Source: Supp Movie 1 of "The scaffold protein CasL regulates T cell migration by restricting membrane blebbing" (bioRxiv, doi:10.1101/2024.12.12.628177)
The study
The authors take primary activated CD4+ T cells from mice, with or without CasL (also called HEF1 or NEDD9), let them migrate on surfaces coated with integrin ligands, and test what CasL does in integrin-dependent migration.

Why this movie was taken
It is the wild-type control, filmed at high magnification and high time resolution to record cell shape in detail for comparison with cells lacking CasL. It shows a wild-type CD4+ T cell, with no drug treatment mentioned, on glass coated with ICAM-1, the ligand of the integrin LFA-1. Single panel, greyscale; it appears to be transmitted light (the exact mode is not stated), and no fluorescent marker is mentioned. 63x objective, 37 °C, one frame per second for 1 min (61 frames). The printed clock runs from 00:00 to 01:00, apparently minutes:seconds although labelled "s". Scale bar 10 µm.

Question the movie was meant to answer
How does a wild-type T cell move on ICAM-1, and what do its outline and any protrusions look like over time?

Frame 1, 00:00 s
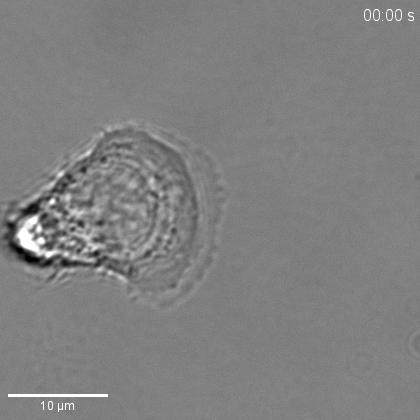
This T cell is already polarised for crawling: it has spread a broad, thin lamellipodium on one side and gathered its thick rear into a narrow, strongly refractile tail, the uropod, so it is probably heading toward the broad side, though a single frame cannot prove motion. In crawling T cells generally, Rac-driven actin polymerisation extends the front and Rho signalling supports uropod formation and rear detachment (PMC2808253), while LFA-1 grips ICAM-1 and couples actin flow to the glass. CasL is a scaffold that becomes phosphorylated when cells adhere to integrin ligands (PMC3706375), so this wild-type cell sets the baseline for how LFA-1 engagement shapes the edge.

The cell is about 22–23 µm long from tail to outermost edge and nearly 20 µm wide across the front, which fits firm spreading on ICAM-1. The large rounded body behind the front is probably the nucleus, with granular organelles around it and crowded toward the uropod, as is typical of migrating lymphocytes. Ahead of the main margin lies a faint second contour, 2–3 µm out and slightly scalloped. It is probably the edge of a very thin sheet, though a diffraction fringe could contribute. The sides taper smoothly to the tail, one of them concave, as expected if cortical tension spans between front and rear attachments.

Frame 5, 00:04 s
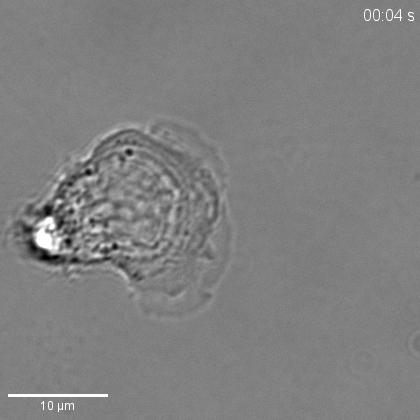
The T cell is crawling toward its broad side, confirming the polarity guessed earlier: in 4 s the uropod moved forward about 1.6 µm and the presumed nucleus about 1.3 µm, roughly 20–25 µm/min. The rear is keeping pace with the body, with no sign of a stuck tail. Myosin may be pulling as fast as rear adhesions release, but other T cells on ICAM-1 often carry the uropod detached and lifted (PMC2994845), so little adhesion may need to be broken there.

The front advances unevenly. The thicker margin moved about 2 µm and nearly caught up with the thin sheet's edge at the centre, where that edge gained less than 1 µm. Meanwhile the sheet extended on both flanks as broad, overlapping lobes with small creases. Because the outer contour moves independently of the inner one, it is very probably real lamellipodium rather than a diffraction fringe. Local bursts of Arp2/3-driven actin assembly could produce such lobes, with cytoplasm flowing in behind. The corner of the concave flank barely moved, perhaps because LFA-1 holds it to ICAM-1, though adhesions are not visible here.

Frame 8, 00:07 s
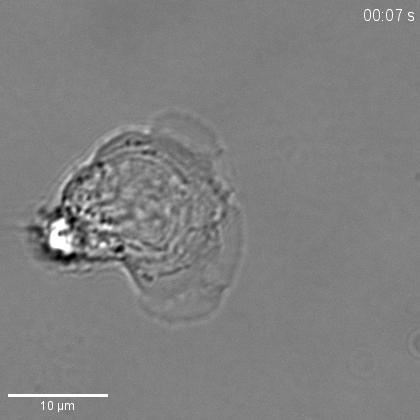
The T cell keeps crawling at a similar speed, but it now pushes mainly through two separate lamellipodial lobes. The forward lobe's outermost edge gained about 1.2 µm in 3 s. The lobe on the opposite flank spread sideways by nearly 1 µm. Between them the thin sheet advanced less, leaving a notch where the thicker margin has almost reached the edge. Actin assembly is probably locally biased toward the lobes, though stronger local adhesion or membrane tension could also hold the notch back. An inner crease in the larger lobe faded, suggesting that overlapping folds flattened or merged into one sheet.

The uropod moved about 1.3 µm, matching the front, so the rear still keeps up. The once ragged rear flank has become smooth and rounded, while the concave flank is straighter and meets the tail at a sharper angle. Both changes fit cortical tension, probably from actomyosin, pulling on a flank held near its front corner. A faint thread behind the tail may be a retraction fibre.

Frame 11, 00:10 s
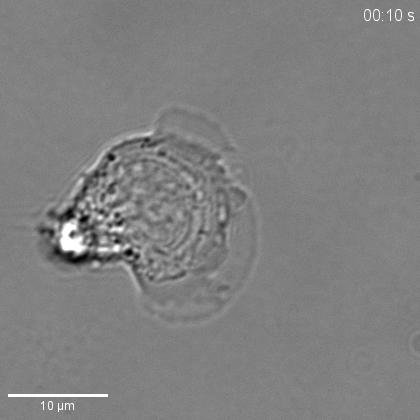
The T cell now pushes its leading edge out faster than its thick cytoplasm follows, so the thin lamellipodium widens. The forward lobe's edge gained about 1.3 µm in 3 s, whereas the thicker margin behind it gained roughly 0.7 µm. The kink between this lobe and the side sheet filled in, leaving one smooth crescent. A small crease stayed almost fixed on the glass as the edge passed it, consistent with new sheet forming ahead of a locally held fold. The opposite lobe also advanced, but the notch between them persists and now carries a small, dark rounded flap, probably a ruffle or fold where the two sheets meet.

The uropod and presumed nucleus each moved about 1.1 µm, so rear retraction remains coupled to the front. The concave flank's outer part hardly moved while the tail closed on it, strengthening the case for local anchorage, probably through LFA-1. The opposite rear flank straightened, as expected under actomyosin tension.

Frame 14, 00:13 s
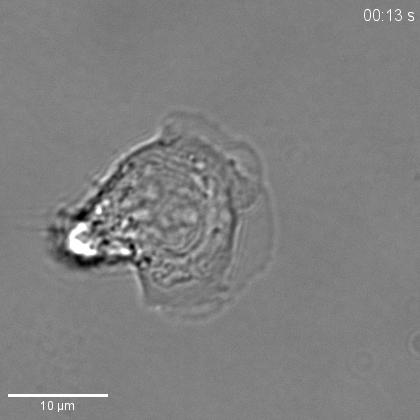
The T cell now concentrates its protrusion at the very front and fills the notch there, while the side lobes stall. A new rounded lobe swelled out beside the small flap, mostly in the last two seconds, bridging the gap between the two older lobes. The forward sheet's edge gained about 1.8 µm, against roughly 0.6 µm for the thicker margin, so the thin lamellipodium keeps widening. The notch was therefore a temporary pause, probably ended by a fresh local burst of Arp2/3-driven actin assembly. The flap broadened with it, consistent with a ruffle or overlapping sheets. Fine lines parallel to the margin may be folds or actin arcs.

The lateral edges hardly advanced, and their rear corners began to draw in, perhaps as side adhesions weaken or tension rises. The small crease still has not moved on the glass and thicker cytoplasm has now reached it, supporting local anchorage. The uropod and presumed nucleus advanced about 1–1.2 µm, so rear release continues, slightly behind the leading edge.

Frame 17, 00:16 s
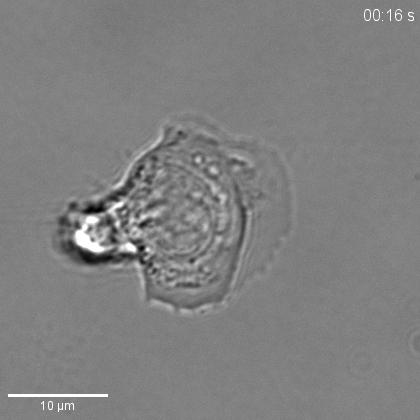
The T cell now channels its protrusion into one side of a joined forward fan while pulling in its flanks. The new lobe merged with the forward sheet, so the notch is gone. Around the former notch the edge gained about 2 µm in 3 s, against roughly 1 µm for the thicker margin, and the flap faded behind the advancing edge. Toward the concave flank the same fan gained under 1 µm or stopped. Actin assembly probably now dominates around the former notch, while the part of the front that had been leading slows.

The lateral sheet beside the concave flank withdrew by nearly 1 µm until its edge met the thicker cytoplasm. This left a scalloped border with small cusps, which suggests an edge retracting between points still held, perhaps by LFA-1. Local loss of actin assembly or rising contractility could each drive this.

The opposite rear flank caved inward by about 1 µm, so the uropod now joins the body through a distinct neck. Actomyosin tension is a likely cause, helped by adhesion release. The uropod and presumed nucleus still advanced roughly 0.8–0.9 µm, so the front is outrunning the body and the cell is lengthening.

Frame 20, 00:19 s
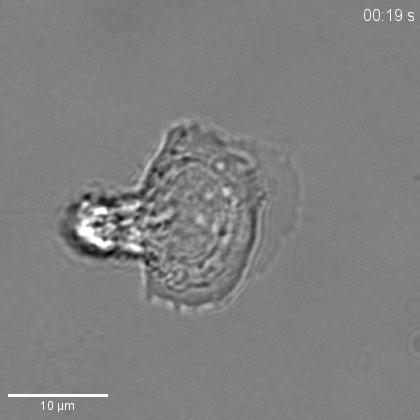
The T cell shifts from extending its sheet to moving its body into it. The foremost edge gained only about 0.8 µm in 3 s, mostly early on, while the thicker margin advanced about 1.4 µm and the presumed nucleus about 1 µm, so the thin lamellipodium narrows. Net actin-driven protrusion has probably slowed, while contraction and cytoplasmic flow carry the body forward over adhesions made earlier.

The uropod lags for the first time, moving roughly 0.5 µm. With the rear flank opposite the scalloped side drawn in by another 1–1.5 µm, the uropod now trails on a longer neck packed with granular organelles. Slower rear release could explain the lag, though the fast-moving body may simply be stretching the neck.

The lateral sheet beside that drawn-in flank has also withdrawn by nearly 1 µm, so protrusion is now confined to the front. On the scalloped side, the cusps stayed fixed and became short spikes as the margin receded between them. These resemble retraction fibres, supporting the earlier guess of point attachments.

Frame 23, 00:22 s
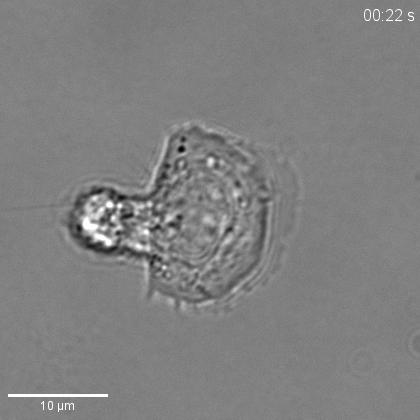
The T cell keeps feeding its thick cytoplasm into ground already covered, while its foremost edge has stalled. The foremost edge made no clear gain in 3 s; only the part nearer the scalloped flank crept forward by about 0.5–1 µm. The thicker margin advanced about 1 µm and the presumed nucleus about 0.6 µm, so the forward sheet narrows further and the cell body is slowing. Actin assembly at the stalled edge is probably balanced by retrograde flow or membrane tension; the sheet is not collapsing.

The uropod moved about 0.6 µm, in step with the nucleus, so the previous lag has not become a stuck tail. It has rounded into a knob on a slimmer neck, as expected if cortical actomyosin squeezes the rear. Behind it, the thread first suspected earlier is now distinct and several micrometres long, supporting a retraction fibre, though a focus change may sharpen it.

On the scalloped side, the margin withdrew another half micrometre or so. The rear-corner spike and one neighbour persist on the glass while others faded, suggesting that point attachments, perhaps LFA-1-based, release one by one.

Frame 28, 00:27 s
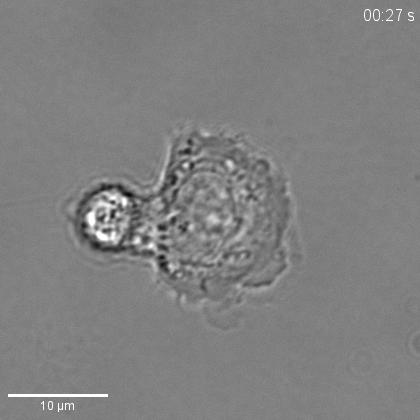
The T cell slows its advance and replaces its single fan with new, patchier protrusions. The presumed nucleus and uropod each moved only about 0.5–0.6 µm in 5 s, about a third of the earlier speed. The front shifted sides: away from the scalloped flank its edge slipped back by about 1 µm, the middle ended near where it began, and the part beside that flank gained about 1 µm. The thicker margin caught up, almost using up the old sheet and leaving a ragged, folded front. Reduced net actin assembly or weaker grip on ICAM-1 could each cause the slowing.

On the scalloped side, a very thin lobe emerged near the front, reaching 2–3 µm beyond the margin mostly by 25 s, then stalled. A second, sharply outlined lobe or ruffle formed between it and the front. Arp2/3-driven assembly has probably restarted locally on this flank, which had been retracting.

The rear-corner spike faded as that corner drew in, consistent with release of a point attachment. The uropod is now nearly spherical, with fewer bright granules in its neck, probably reflecting cortical contraction and redistribution of organelles.

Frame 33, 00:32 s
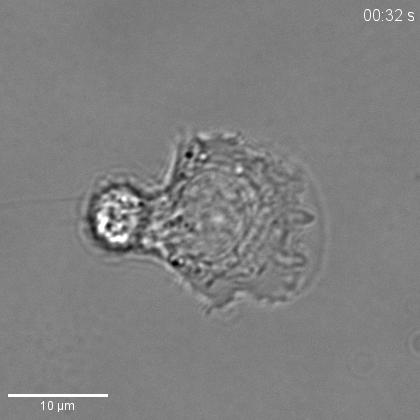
The T cell has restarted its leading edge: a single broad, very thin lamellipodium replaces the patchy protrusions of the previous interval. Its smooth rim advanced about 2.5 µm in 5 s, fairly steadily, so Arp2/3-driven actin assembly probably again exceeds retrograde flow across the whole front. The thicker margin follows as fingers, two of them elongated and pointing forward, that formed from about 30 s behind the rim. They could be cytoplasm entering the sheet unevenly, or radial folds or actin bundles; without an actin marker these cannot be separated.

The thin lobe on the scalloped side almost disappeared, perhaps because it never gained stable LFA-1 attachment. The second lobe merged into the fan. Behind it, the flank straightened into a taut line from the neck to a pointed front corner, fitting actomyosin tension against a remaining attachment.

The presumed nucleus and uropod each advanced only about 1 µm, so protrusion has recovered before body speed. The trailing thread persists, supporting a retraction fibre.

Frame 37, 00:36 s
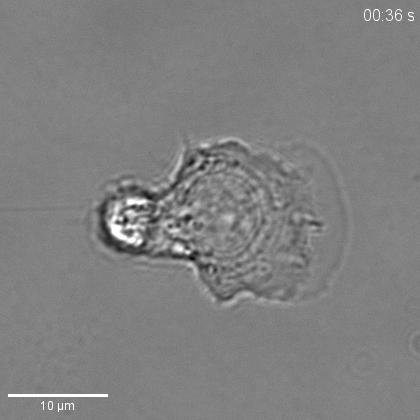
The T cell drives a second strong protrusion while its body begins to catch up. The smooth rim advanced about 2.4 µm in 4 s, and the thin sheet widened toward one side. The presumed nucleus and uropod each moved about 1.1–1.2 µm, somewhat faster than in the previous interval. Arp2/3-driven assembly probably still exceeds retrograde flow, while contraction and rear release keep the tail coupled to the body.

The rim has outrun the two fingers: one thinned to a fine line whose tip gained less than 1 µm, and the other faded almost in place. This favours folds or actin bundles over cytoplasm streaming into the sheet.

The flank ending in a pointed corner no longer forms a taut line. It kinked sharply where the neck meets the body, beside a compact refractile organelle cluster, as the corner drew forward and inward by roughly 1–1.5 µm. Its attachment has probably loosened, perhaps with stronger contraction at the neck. The trailing thread persists.

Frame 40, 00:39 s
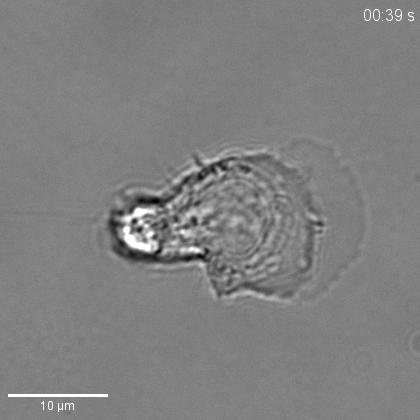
The T cell has brought its body back to nearly its original crawling speed while the front keeps extending. The uropod moved about 1.3 µm in 3 s and the presumed nucleus about 1 µm, so rear release again supports fast movement. The rim gained roughly 1.5 µm but lost its smooth arc, becoming finely scalloped with a shallow notch. This suggests actin assembly or grip now varies along the edge. The thicker margin gained only about 0.5–0.7 µm and became a cleaner contour; the old finger's tip hardly moved on the glass, supporting a locally held fold.

The flank opposite the kink collapsed inward, mostly in the last two seconds. Its rear corner drew in by about 2–2.5 µm. Only a short stub of its spike stays sharp, but a fading outer part still reaches back almost to the old tip, so the attachment there may be weakening under actomyosin tension rather than gone.

The pointed corner on the kinked flank shifted only about half a micrometre inward while the body passed it, so after its earlier slip it is still held, or held again. The refractile cluster stretched along the neck, perhaps as organelles were squeezed forward.

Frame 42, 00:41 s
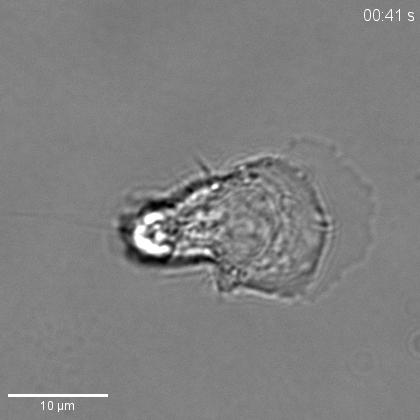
The T cell now moves as a coordinated unit, at or slightly above its original speed. In 2 s the uropod, thicker margin and rim each gained about 1 µm, and the presumed nucleus nearly as much, so protrusion and rear retraction are matched and the thin sheet keeps its width. The rim stays scalloped, suggesting that actin assembly or grip still varies along the edge.

The flank with the spike kept drawing in, and its neck straightened into a taut, refractile band, as expected under actomyosin tension. The clearly visible part of the spike lengthened from about 1.4 to 2.4 µm because its base moved while its tip barely shifted. Its faint outer end has gone, but the spike is probably still attached nearer the cell and is being drawn out as a retraction fibre.

On the other flank, the pointed corner shifted about half a micrometre as the kink closed on it, so some hold remains. The trailing thread now meets a small point on the tail at an angle, supporting a tether still anchored behind.

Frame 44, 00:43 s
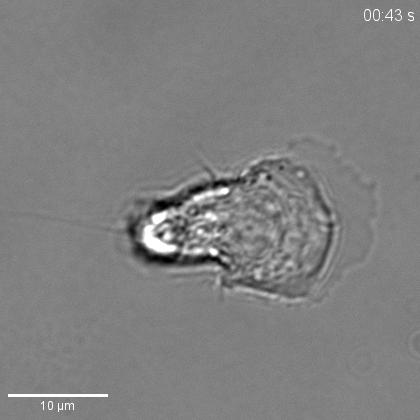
The T cell keeps hauling its rear and body forward while its leading edge almost pauses. In 2 s the uropod and thicker margin each advanced roughly 0.9–1 µm, but most of the rim gained no more than about 0.3 µm, so the thin sheet narrowed by about half a micrometre. As in the earlier stall, actin assembly is probably balanced by retrograde flow or membrane tension, while contraction and rear release continue.

Both flanks are peeling off side attachments. The spike on the taut flank drew out to nearly 4 µm and thinned as its base moved away from an almost fixed outer end, strengthening the retraction-fibre reading. Just ahead of it, the flank dented inward, so the contracted neck now reaches further forward. On the kinked flank, the pointed corner shrank inward by almost 1 µm, leaving a short thread, probably a smaller tether. The trailing thread now meets the tail as a nearly straight line, consistent with tension on a fibre still held behind.

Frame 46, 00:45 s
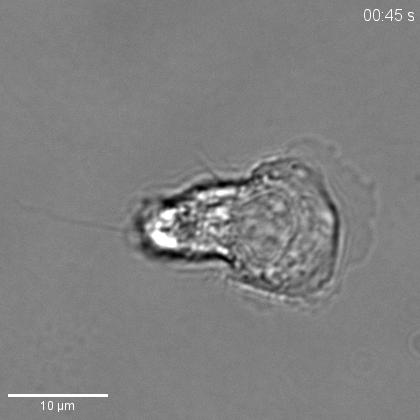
The T cell continues to pull its body over ground already covered while its foremost edge stays stalled. In 2 s the uropod advanced about 0.8 µm and the presumed nucleus roughly 1 µm, but the rim made no clear gain. The thicker margin moved about 0.5 µm, narrowing the thin sheet again, so contraction and rear release still outlast net actin-driven protrusion.

The kinked flank has let go of its pointed corner: the short thread faded first, then the corner rounded off in the last second, suggesting that its remaining attachment failed. A faint scalloped contour appeared about 1–1.5 µm outside this flank from about 44 s and spread toward the front corner by 45 s. It is probably a new thin lamellipodial sheet, though still faint.

The trailing thread changed from nearly straight to curved in the last second: its outer part swung sideways by more than 1 µm and its far end came into view. Its distant anchor has probably released, leaving it slack. On the taut flank, the spike persists but is fainter.

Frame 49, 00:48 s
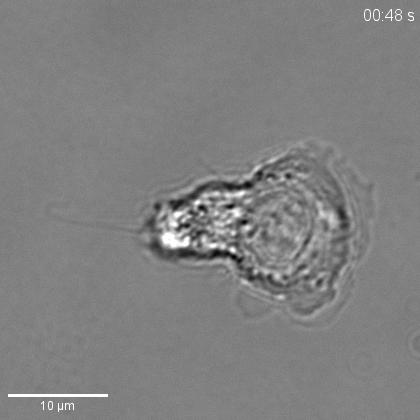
The T cell is redirecting protrusion toward its formerly kinked flank while its body catches up with the stalled front. The uropod and presumed nucleus each advanced about 1.2 µm in 3 s, but the foremost rim made no gain and slipped back slightly beside the active flank. With the thicker margin moving about 1 µm, the forward sheet is nearly used up.

The faint contour on that flank was indeed a new lamellipodium: it grew into two thin lobes, the larger around the front corner, reaching about 1.5–2 µm further out. A thicker flap emerged inside the larger lobe by 46 s and broadened steadily, probably a ruffle or cytoplasm entering new sheet. Arp2/3-driven assembly has probably shifted to this side; whether the cell will turn is unclear.

The trailing thread's outer end moved about 3 µm toward the cell, more than twice as far as the uropod, and folded into a hook, strengthening the case that its distant anchor released. The spike on the other flank has almost disappeared.

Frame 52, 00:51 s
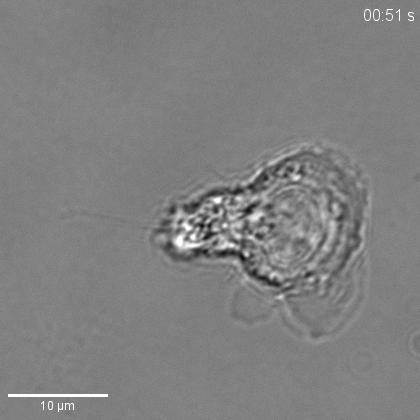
The T cell now splits its effort: its old forward sheet is used up as the rim draws back and thicker cytoplasm moves in, while new lamellipodium spreads on the formerly kinked flank. At the front, the rim withdrew by about 0.7–1 µm in 3 s while the thicker margin advanced about 1.3 µm, so the two have almost met. Retrograde flow, membrane tension or contraction now probably outweighs actin assembly there. On the active flank, the larger lobe reached about 1.4 µm further outward, and the flap inside it moved faster, catching the rim at a blunt point. Its dark body then thinned into flat sheet, which favours a ruffle or overlapping sheet unfolding over cytoplasm pouring in. Arp2/3-driven assembly probably remains biased to this side.

The smaller lobe grew only slightly, toward the rear. The bright junction between the lobes stayed fixed on the glass as the body passed, suggesting an attachment, perhaps through LFA-1.

The uropod and presumed nucleus each advanced about 1.2–1.4 µm, so rear release remains coupled. The trailing thread's end moved a similar distance, consistent with a detached fibre being towed. The cell's travel direction has not clearly turned toward the lobes.

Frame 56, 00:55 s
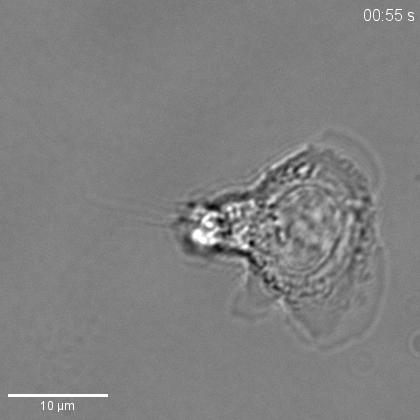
The T cell restarts its leading edge as two thin lamellipodial lobes, so protrusion is no longer biased to one flank. A new lobe, apparent from about 52–53 s, spread 1–2 µm beyond the front corner on the opposite side. The older large lobe moved its forward rim about 2 µm over 4 s, but its side edge only about 1 µm. The centre between them gained less, leaving a shallow notch. Arp2/3-driven assembly has probably resumed on both sides, which argues against a committed turn.

The rear contracts strongly: the uropod advanced about 1.9 µm, ahead of the presumed nucleus at about 1.2 µm. The neck shortened and narrowed, and its organelles packed into a bright refractile cluster, as expected if actomyosin squeezes the tail. A second faint thread now trails beside the first, probably another retraction fibre.

The smaller side lobe stopped growing and stayed nearly fixed on the glass, with its bright junction, as the body moved past, consistent with local adhesion.

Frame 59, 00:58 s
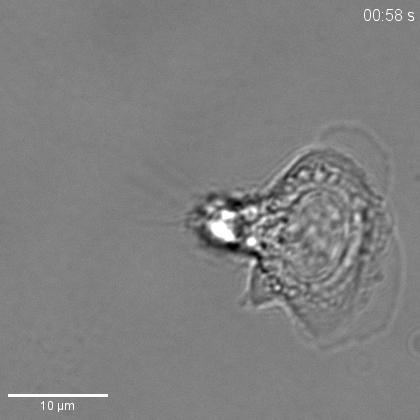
The T cell keeps pushing both frontal lamellipodial lobes forward while its rear contracts and one side protrusion collapses. The larger lobe's forward rim gained about 1.6 µm in 3 s and the opposite lobe about 1.2 µm, but the larger lobe's side edge stayed put. Protrusion is therefore aligned with travel, strengthening the case against a turn.

The smaller side lobe, stalled earlier, drew in by about 1.5–2 µm, mostly after 56 s. It became a sharp-edged flap with a short spike at its corner, while its bright junction with the larger lobe stayed nearly fixed on the glass. Lost actin support or weak LFA-1 grip could let tension pull the sheet back between remaining attachments.

The uropod advanced about 1.4–1.6 µm, ahead of the presumed nucleus at about 1 µm. Its organelles condensed into one refractile mass, as expected if actomyosin squeezes the tail, though the uropod lifting could add brightness. The first trailing thread swung outward, supporting a free end.

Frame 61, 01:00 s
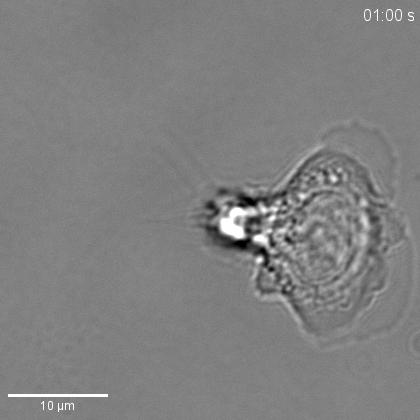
The T cell ends the minute with protrusion and rear retraction in step. The larger lobe's rim gained about 1 µm in 2 s and the opposite lobe roughly 0.6 µm, its edge turning finely scalloped. Between them, thicker material has nearly filled the notch, and behind the larger lobe a sharper, ruffled margin now divides thick cytoplasm from thin sheet. The uropod advanced about 1–1.3 µm against 0.8 µm for the presumed nucleus. The tail is therefore still closing on the body, probably through actomyosin contraction, but the new sheet offsets this and the whole cell stays about 21 µm long.

The collapsing side flap shrank by another micrometre or so and lost its spike. Its junction with the larger lobe, previously fixed, slipped inward by about 0.6 µm, suggesting that this attachment is yielding. Several faint threads now fan from the tail.

Overall, this wild-type cell crawled about 19–20 µm on ICAM-1 without a stuck rear, repeatedly renewing broad, thin lamellipodia as side attachments gave way. What CasL contributes needs the knockout comparison.

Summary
This wild-type T cell crawled by repeatedly renewing a thin lamellipodium, moving its body onto that sheet and retracting its uropod. In T cells generally, Rac-driven actin assembly extends the front, Rho signalling supports the uropod and rear detachment (PMC2808253), and LFA-1 grips ICAM-1. Those molecules are inferred here because nothing is labelled.

The cell was polarised at 00:00 and moved about 19–20 µm in the minute. Patchy lobes merged into one fan by 00:16. The rim then stalled until about 00:26, while the body slowed to about a third of its speed. A broad sheet grew from 00:27 to 00:41, stretching the cell to about 26 µm by 00:39. From about 00:42 the rim stalled again, then slipped back by up to 1 µm by 00:51, while the body kept moving into the sheet; this shortened the cell to about 21 µm. Side attachments yielded, and the trailing thread's outer anchor probably released near 00:45. New lobes grew on one flank from about 00:44 and the other from about 00:52. From then to 01:00 both advanced as fast as the rear retracted, so length held steady.

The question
The movie answers the descriptive question clearly for this one cell. It crawled at about 19–20 µm/min, brisker than the 8–15 µm/min average quoted for T cells (PMC9277003), in a nearly constant direction, stayed polarised and never developed a stuck tail. Its front made broad, very thin lamellipodia, up to about 5 µm deep (00:41), that changed between a single fan (00:16, 00:36) and separate or scalloped lobes (00:07, 00:45, 01:00). Narrow processes appeared mainly on the flanks and tail (00:22, 00:45), and most looked like retraction fibres rather than pushed-out filopodia. No bleb appeared: the fastest rounded lobe (00:11–00:13) was thin and sheet-like and grew at about 1 µm/s. In the paper's companion movie of a CasL-lacking cell, a smooth refractile bulge popped out by more than 2 µm within a second.

It answers only partly how wild-type T cells move, because one cell for one minute shows neither typical variation nor adhesions. It says nothing directly about CasL without a knockout comparison across many cells.

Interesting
The front pulses. The rim ran at about 0.6 µm/s, stalled from about 00:18 and again from 00:42, and restarted near 00:27 and 00:52, each time about when thick cytoplasm reached it. The body slowed with the first stall (about 0.1 µm/s) but not the second (about 0.4 µm/s), so a stalled rim does not by itself stop the body. Rising membrane tension might pause actin assembly until the body catches up. The pauses are clear, but two rounds about 25 s apart do not prove a regular cycle. Longer movies with Lifeact and a membrane-tension probe such as Flipper-TR, with Arp2/3 or myosin inhibited, could test this.

Some lamellipodial folds and lobe junctions stay fixed on the glass as the cell passes (00:07–00:13, 00:36–00:39, 00:46–00:53). They may mark LFA-1 attachments. I am moderately sure they are held, but not by what. TIRF or interference reflection imaging with labelled LFA-1 or talin would show this, along with varying ICAM-1 density.

The tail draws out thin threads; one became hooked after its outer end apparently released (00:45–00:48), and several fanned out by 01:00. They are probably retraction fibres. When rear release is blocked with a calpain inhibitor, T cells on ICAM-1 grow thin LFA-1-bearing extensions behind them (PMC2994845), so these threads may carry LFA-1, but whether they leave membrane or integrin on the glass is a guess. Membrane dye and LFA-1 staining of the vacated track could test it.

